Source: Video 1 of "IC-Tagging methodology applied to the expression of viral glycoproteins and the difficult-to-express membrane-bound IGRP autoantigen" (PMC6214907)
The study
The avian reovirus protein fragment muNS-Mi forms protein microspheres in cells, and proteins carrying its "IC" domain as a tag can be loaded into them. The authors try to adapt this system to the endoplasmic reticulum (ER) and to bacteria.

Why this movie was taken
To follow living cells making both ER-directed components. Cultured cells (DF-1, the line used in the paper's transfections) were co-transfected with sec-muNS-Mi* (signal peptide plus muNS-Mi with its N-glycosylation site mutated; not fluorescent) and sec-mRFP-IC* (signal peptide, red fluorescent protein and the IC tag). Orange is taken to be the mRFP signal; grey is the transmitted-light image, which also shows neighbouring cells without the signal. Single panel, Nikon TiE microscope with incubator, started 24 h after transfection. The printed clock runs from about 1 min to 11 h 16 min over 46 frames (about 15 min apart, calculated). Scale bar 10 µm.

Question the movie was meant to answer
How do the fluorescent cell and its labelled protein look and behave over about 11 h, compared with the non-transfected cells in the same field?

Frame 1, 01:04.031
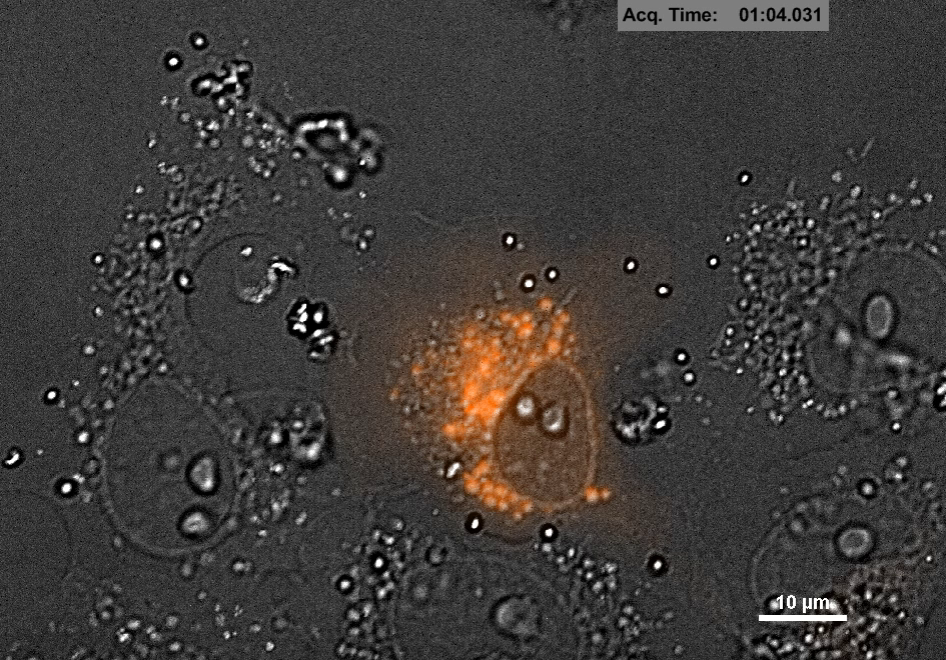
About a day after transfection, the central DF-1 fibroblast has made and accumulated sec-mRFP-IC*, while its neighbours show little or no mRFP and serve as internal controls. The signal peptide should send both proteins into the ER as ribosomes make them. There, muNS-Mi* is meant to self-assemble into microspheres and capture mRFP through its IC tag, which would hold cargo that might otherwise be secreted. The movie asks whether such assemblies persist, move or fuse, and whether the cell tolerates them.

Most of the bright mRFP is already concentrated in rounded bodies of roughly 1 µm, crowded on one side of the nucleus and curving around its lower edge. They could be microspheres within ER, but mRFP also stays fluorescent in lysosomes (PMC3931630), so vesicles holding it could look similar; muNS-Mi* itself is unseen. A weaker, even mRFP signal fills the nuclear profile, stops at its border and is lower over both nucleoli. This suggests that some mRFP is free in the nucleoplasm, as GFP-IC without muNS is in other work (PMC2980485), and so never entered the ER or did not stay there. Stray light and envelope signal from above and below may add to it.

The cell looks viable: diffuse mRFP outlines a well-spread body with a tapered process, and the nucleus has a smooth outline and two distinct nucleoli. Unlabelled neighbours also carry many perinuclear granules, so granularity alone does not indicate microspheres.

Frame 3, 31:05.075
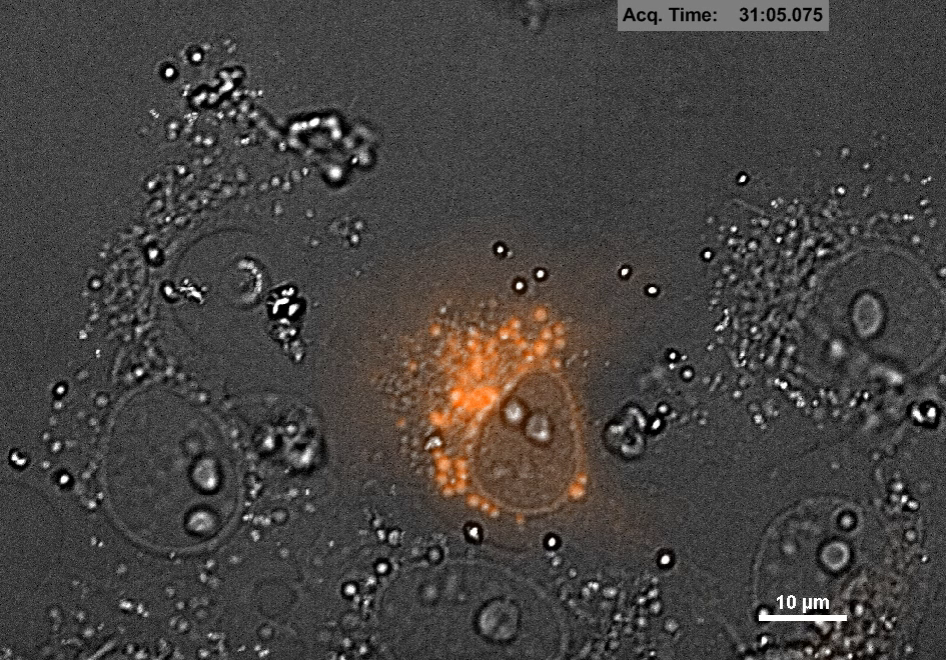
Over half an hour the transfected cell keeps its mRFP packaged in discrete perinuclear bodies while its cytoplasm rearranges them. The densest group stays against the same side of the nucleus. The bodies below it spread from a tight cluster into a looser row along the nuclear edge, and the small pair on the opposite side now sits close against the envelope. Motor transport or movement of the surrounding ER could do this, so their mobility does not separate ER-held microspheres from lysosomes. Most stay separate rather than merging into one mass, but frames 15 minutes apart cannot exclude fusion or exchange.

The weaker mRFP signal still fills the nuclear profile evenly and stops at its border, so the presumed nucleoplasmic pool is stable over this time. Many granules at the cluster's outer edge carry little mRFP, so the label is selective.

The nucleus shifts about 2 µm but keeps its outline and paired nucleoli. Some neighbouring nuclei shift similarly, and their granules also reshuffle, so nothing here suggests distress specific to the transfected cell.

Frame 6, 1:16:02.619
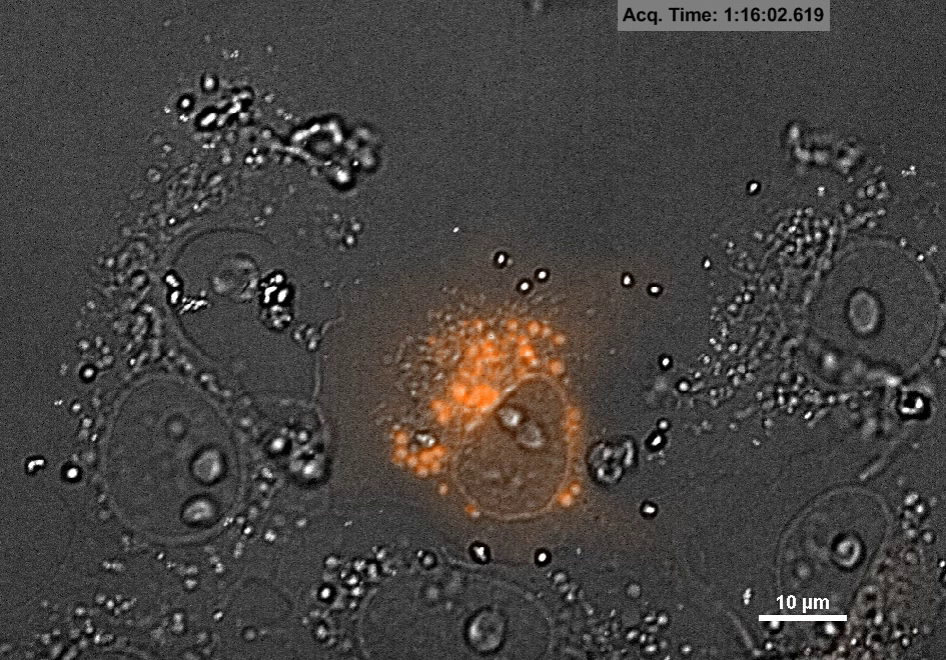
The transfected cell keeps sorting its mRFP-loaded bodies around the nucleus without consolidating them. The loose lower row gathers into a tight raft within about 15 minutes, then separates from the nuclear edge, drawing roughly 2-3 µm away and leaving one or two bodies behind. Since the raft travels together, its bodies are probably tethered or held in the same stretch of cytoplasm or ER, pulled by motors or the cytoskeleton.

About ten bodies sit in contact there for half an hour and remain separately resolvable. That argues against freely coalescing liquid droplets, but fits either solid protein microspheres or vesicles separated by membrane. From about an hour, small labelled bodies also line the opposite side of the nucleus; they may have come down from the upper cluster or simply entered the focal plane.

The densest cluster and the poorly labelled outer granules persist. Both nucleoli remain, and an unlabelled neighbour redistributes its granules just as strongly, so this traffic needs no expression-specific cause.

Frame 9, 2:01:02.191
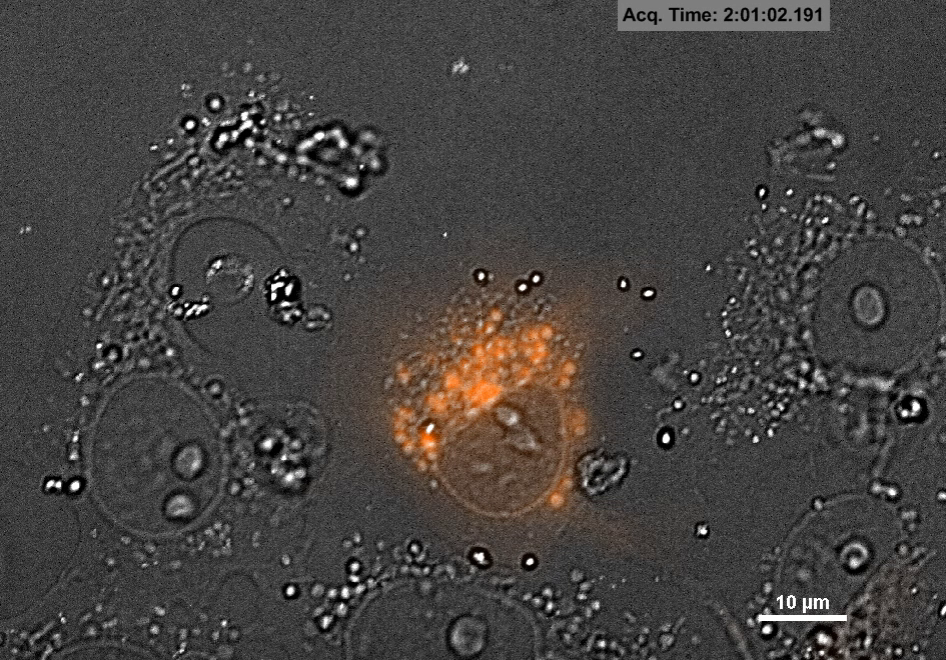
The transfected cell breaks up the raft it had assembled, so the contacts between its mRFP-loaded bodies are reversible. Within 15 minutes a file of bodies lines the cluster's outer margin above the raft. The packed group then thins and lies close to the nucleus again, and by two hours its members form a loose chain beside the envelope. Bodies that can touch for over half an hour and still separate have evidently not fused wholesale, and any tether inferred earlier must be temporary. Motors pulling on individual vesicles, or ER remodelling around microspheres, could both do this.

An unlabelled refractile granule stays with the group throughout; a bright body now overlaps it, but one focal plane cannot show whether they are joined.

The densest cluster keeps its contact with the flattened side of the nucleus while its outer bodies spread apart, but nucleus and cluster are turning together. The cluster's axis from the nucleus has swung about 30° since 0:31, and the nucleoli have moved the same way. The cluster probably marks the centrosome region, where microtubules would gather organelles, so the cytoskeleton may be turning both. Both nucleoli persist, with no sign of toxicity.

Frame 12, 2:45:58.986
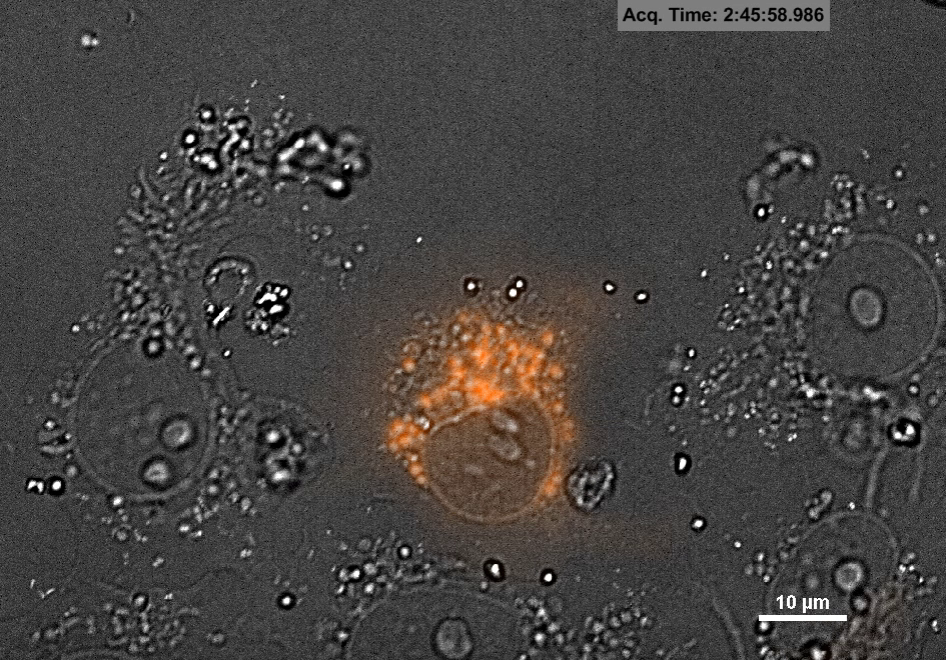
The transfected cell regathers the bodies it had just dispersed, so packing and loosening at this edge of the nucleus is a repeating process. Within 15 minutes the loose chain bunches around the refractile granule. By 2:46 most of its members form a compact knot off the nuclear shoulder, with a few trailing along the envelope. The granule now lies between knot and nucleus with little mRFP of its own, so its earlier overlap with a bright body was probably chance stacking. Reversible motor-driven crowding fits this better than progressive aggregation, but still does not distinguish ER-held microspheres from lysosomes.

In the main cluster, poorly labelled granules are interspersed among labelled bodies, while the densest patch keeps its juxtanuclear place, as a centrosomal anchor would predict. The nucleus keeps turning with it, and its long axis now lies well round from where it began. The pointed nucleolus looks rounder, perhaps only through a focal shift. One unlabelled neighbour's nucleus moves roughly 4 µm, more than the transfected cell's, so motility remains ordinary here.

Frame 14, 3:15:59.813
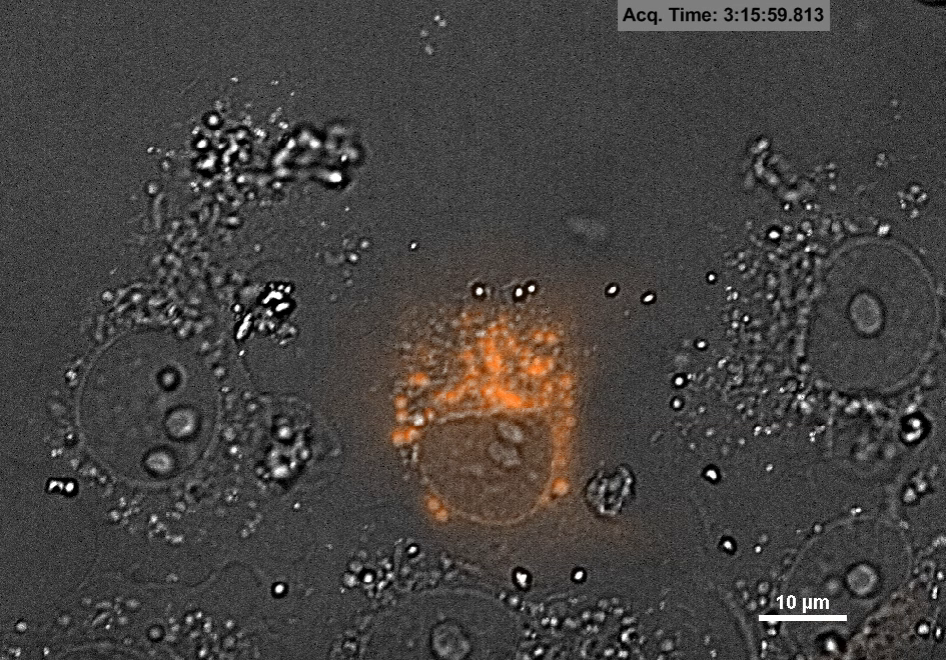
The transfected cell loosens its knot again and appears to send part of it along the nucleus. Within 15 minutes the knot becomes a short file, with two or three mRFP-loaded bodies separated below it. By 3:16 a pair lies about 4-5 µm farther round the envelope, most likely from that subgroup, although I cannot follow each body between frames. Such an uneven split favours local, motor-driven transport over drift of the whole cytoplasm, but vesicles or ER carrying microspheres could both move this way.

The nucleus straightens where it faces the main cluster, becoming almost D-shaped. An unlabelled neighbour's nucleus also flattens beside its own granules, so mRFP bodies need not be the cause. Organelle crowding or cytoskeletal force around the centrosome could press on both envelopes. Another neighbour has lost a large, clear rounded area, either a vacuole or a gap, so bigger changes are happening in cells without the label.

The densest patch keeps its place and the paired nucleoli persist, so the reshaping comes with no visible sign of nuclear damage.

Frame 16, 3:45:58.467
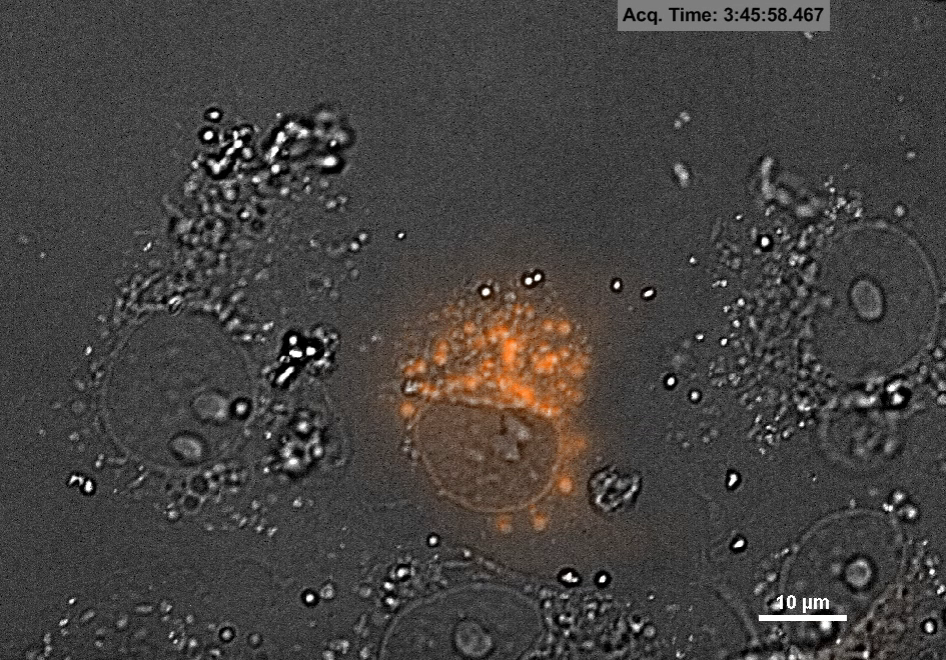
The transfected cell carries small mRFP-loaded cargoes around its nucleus quickly while the main cluster stays anchored. Within 15 minutes the isolated pair disappears from one side of the lower envelope and a similar pair appears about 11 µm away, near the other side. If it is the same pair, it averaged at least 0.7 µm/min, with the partners moving together. By 3:46 two bodies sit there about 4 µm apart, another reversible contact. An exchange with bodies entering focus is also possible. Microtubule motors could easily exceed this average, so it identifies neither lysosomes nor ER-held microspheres.

The shoulder group thins around the refractile granule, and some of its bodies may have rejoined the cluster.

The nuclear face against the cluster stays flat but tilts, and the densest patch follows it, as expected if the two are mechanically linked. Cluster and nucleus have by now turned about 50° together since 0:31. The nucleoli look more angular beside a short dark line, perhaps an envelope fold or a focal change, but they still cast two separate mRFP-poor shadows. An unlabelled neighbour's nucleus shifts about 4 µm.

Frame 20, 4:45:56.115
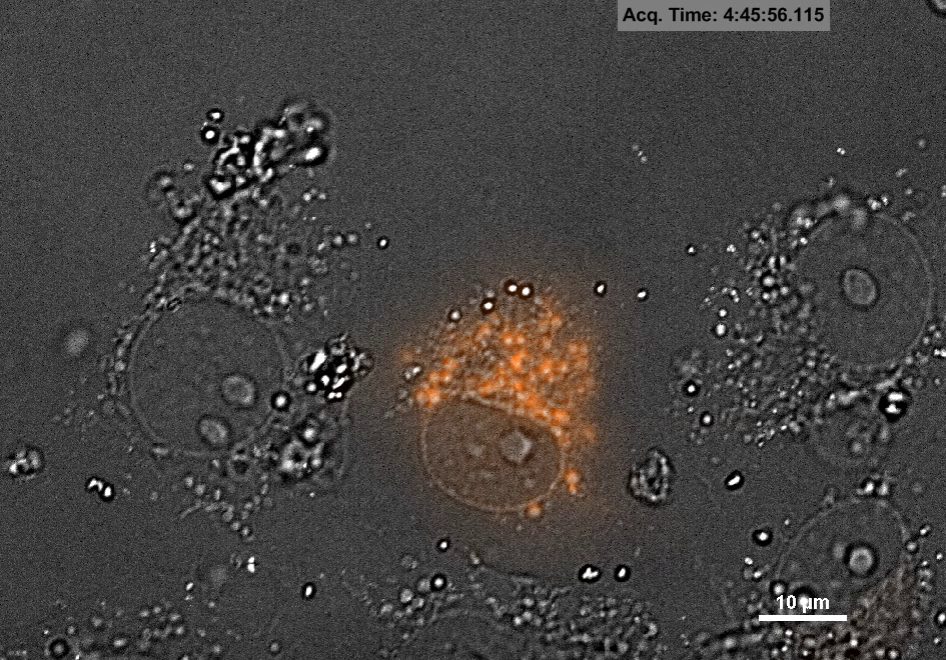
The transfected cell keeps circulating small mRFP-loaded cargoes around the nucleus and returning some to the main cluster. By 4:01 one body remains beneath the nucleus. The other is gone, while a similar body appears more than 10 µm away along the opposite flank, climbs, and by 4:31 can no longer be seen apart from the shoulder group. That group goes from a short file to a bright knot, its packing cycle repeating. If it is one body, this suggests inward transport toward the presumed centrosome, which either vesicles or ER-held microspheres could undergo.

The cluster stays anchored, but its densest patch opens into separate bodies, with no trend toward one mass. The whole cell's mRFP signal is now nearly 20% weaker than at the start, over the nucleus as well as overall, so the bodies are not visibly emptying into the nucleus. Bleaching, or loss faster than synthesis, could explain the fading.

The dark nuclear line disappears and the adjoining nucleoli look like one polygonal body from 4:01, beside a faint spot. Their two mRFP-poor shadows also become one. Agreement between the two signals favours nucleolar fusion, or one nucleolus turning above the other as the nucleus rotates, over a simple change of contrast.

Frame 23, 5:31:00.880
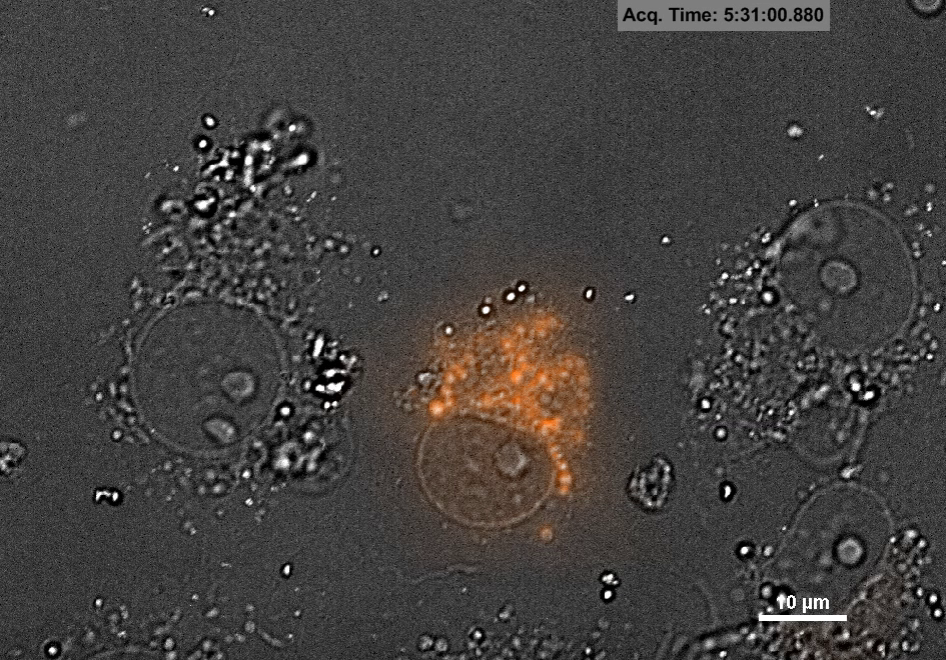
The transfected cell repacks mRFP-loaded bodies at two sites beside its nucleus. At the shoulder, the knot tightens by 5:01, and by 5:16 its brightest part looks like one rounded body, roughly 2 µm across, that persists at 5:31 while smaller bodies string out above it. This is the best candidate so far for local fusion, but tight stacking below the resolution limit would look the same, and earlier knots have come apart. Unlabelled granules remain outside it, so packing is still selective.

On the opposite flank, a pair holds position while small bodies fill the gap to the cluster, making a beaded file along the envelope by 5:31. Such a file suggests a shared microtubule track or a perinuclear ER strand. The lone lower body moves off the envelope, then about 4 µm sideways, so not all traffic runs inward.

The nucleus rounds up, so its flattening was reversible. The polygonal nucleolus persists, making a momentary focal artefact less likely. An unlabelled neighbour's granular cytoplasm withdraws below, while the transfected cell stays spread.

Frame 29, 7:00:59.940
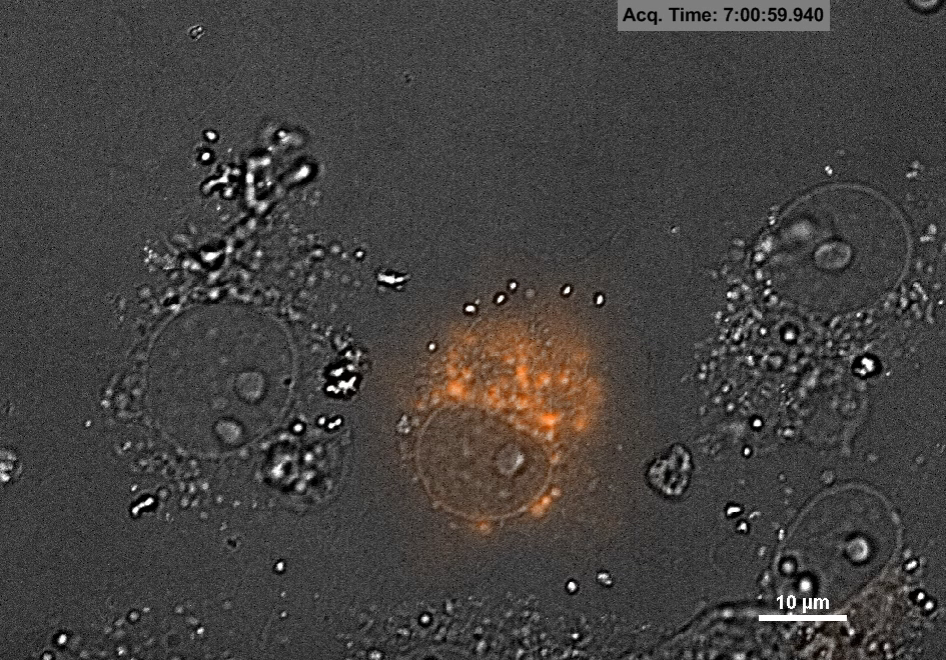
The transfected cell sends some mRFP-loaded cargo away from its main cluster while keeping most of it anchored there. The beaded file beside the nucleus breaks up from about 6:00. Its lower bodies appear to slide a few micrometres down around the envelope, becoming an elongated group by 7:01. The lone body beneath the nucleus reaches the envelope by 6:01 and stays close to it. Traffic in both directions, with repeated pauses at the nuclear surface, fits microtubule motors or ER strands, so it still does not settle what encloses the cargo.

At the shoulder, a bright patch persists beside the refractile granule until 6:31. The patch then lies 2-3 µm off the envelope while the granule goes the other way along it, so the two were not firmly joined. The patch looks irregular again, which weakens the case for fusion.

The cluster blurs by 7:01, perhaps because the cell thickened or left focus; release of mRFP cannot be inferred. The nuclear face beside it flattens again, but the polygonal nucleolus and smooth envelope remain, without visible damage.

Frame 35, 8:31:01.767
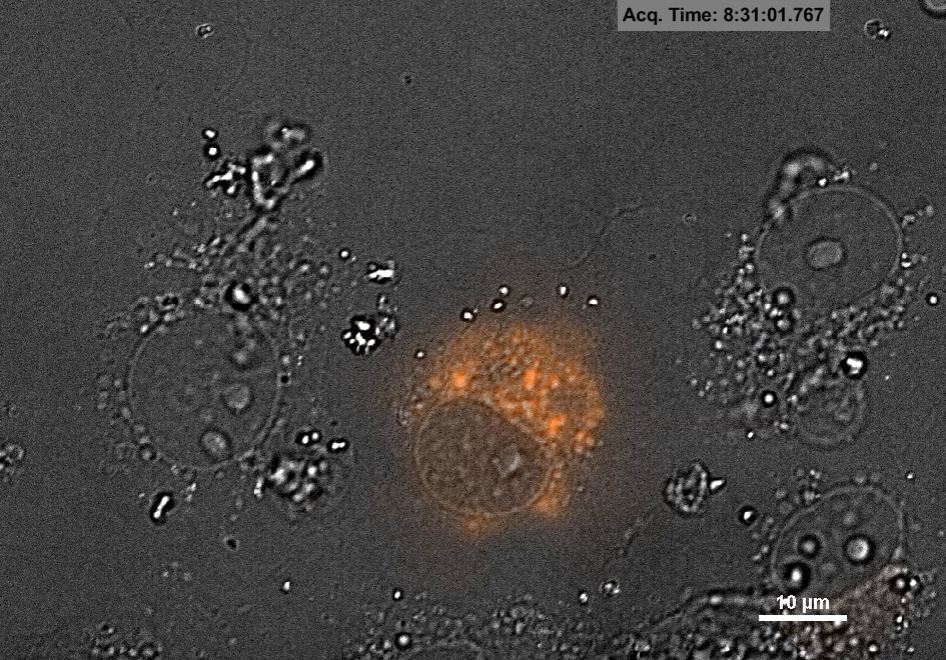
The transfected cell enters a steadier phase, in which large mRFP-rich groups keep their places for about 90 minutes while smaller bodies still move. Bright patches at the nuclear shoulder, mid-cluster and opposite nuclear edge remain recognisable throughout, neither merging nor dispersing. The shoulder patch, which earlier packed and loosened, may now be better anchored or simply pausing. The joint turning of nucleus and cluster is also ending, after about 80° in eight hours.

On the opposite flank, the elongated group separates by 7:16, with a pair drawing away from the envelope, then regathers by 8:01. Local packing is therefore still reversible, and does not identify ER-held microspheres over lysosomes. The refractile granule visits the shoulder at 7:16-7:31 and retreats without visibly gaining mRFP, further evidence that it is independent.

By 8:31 rounded bodies are clear again at the cluster's outer edge, so the earlier blur was probably focal rather than loss of packaging. The nuclear face straightens again and the nucleolus looks more irregular, but the envelope stays smooth. An out-of-focus looped structure that had lain over an unlabelled neighbour's nucleus now reaches beyond it; it could be a protrusion or attached debris.

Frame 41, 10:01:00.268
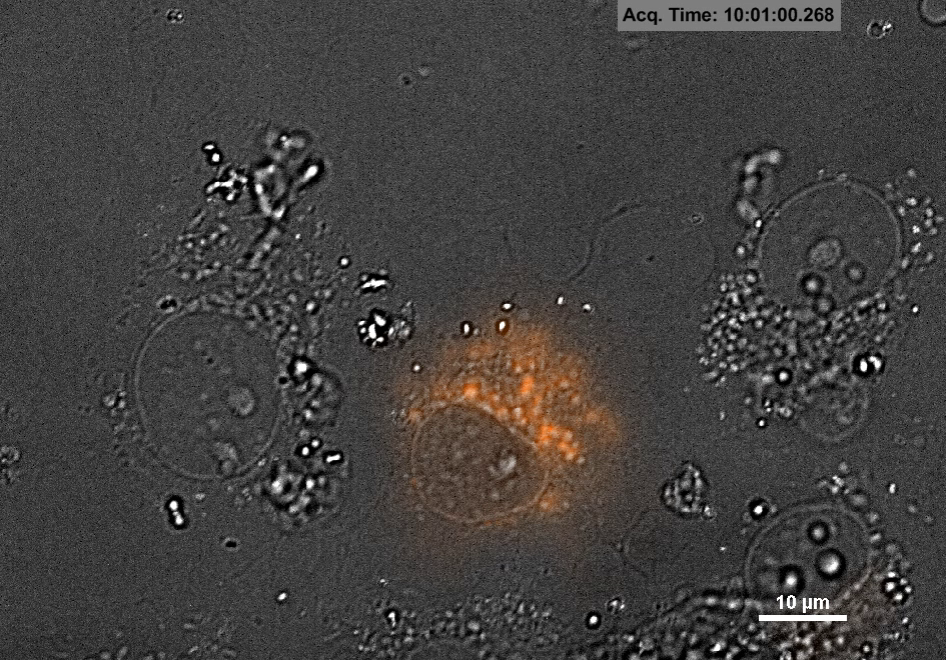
The transfected cell keeps two mRFP-rich sites anchored, at the nuclear shoulder and mid-cluster, while it remodels the rest. These patches have now held for about three hours, extending the steadier phase. The opposite-edge patch did not. It loosens, and by 10:01 it is a beaded file of separate bodies of roughly 1 µm running outward from the envelope. The group below it thins to a small remnant. Bodies this similar to those at the start argue against steady coalescence, but still fit microspheres in ER or membrane-bound vesicles.

Beneath the nucleus, one labelled body shifts along the envelope by 8:46, then is gone at 9:01, when a similar one appears about 10 µm farther round, below the shoulder, and stays. If it is the same body, this was another rapid run ending in a pause.

From about 9:46 the cluster's rounded outer margin becomes lobed, probably as ER or cytoplasm extends locally. An unlabelled neighbour packs its granules densely against its own nucleus, so clustering needs no muNS-Mi*. The transfected nucleus stays intact.

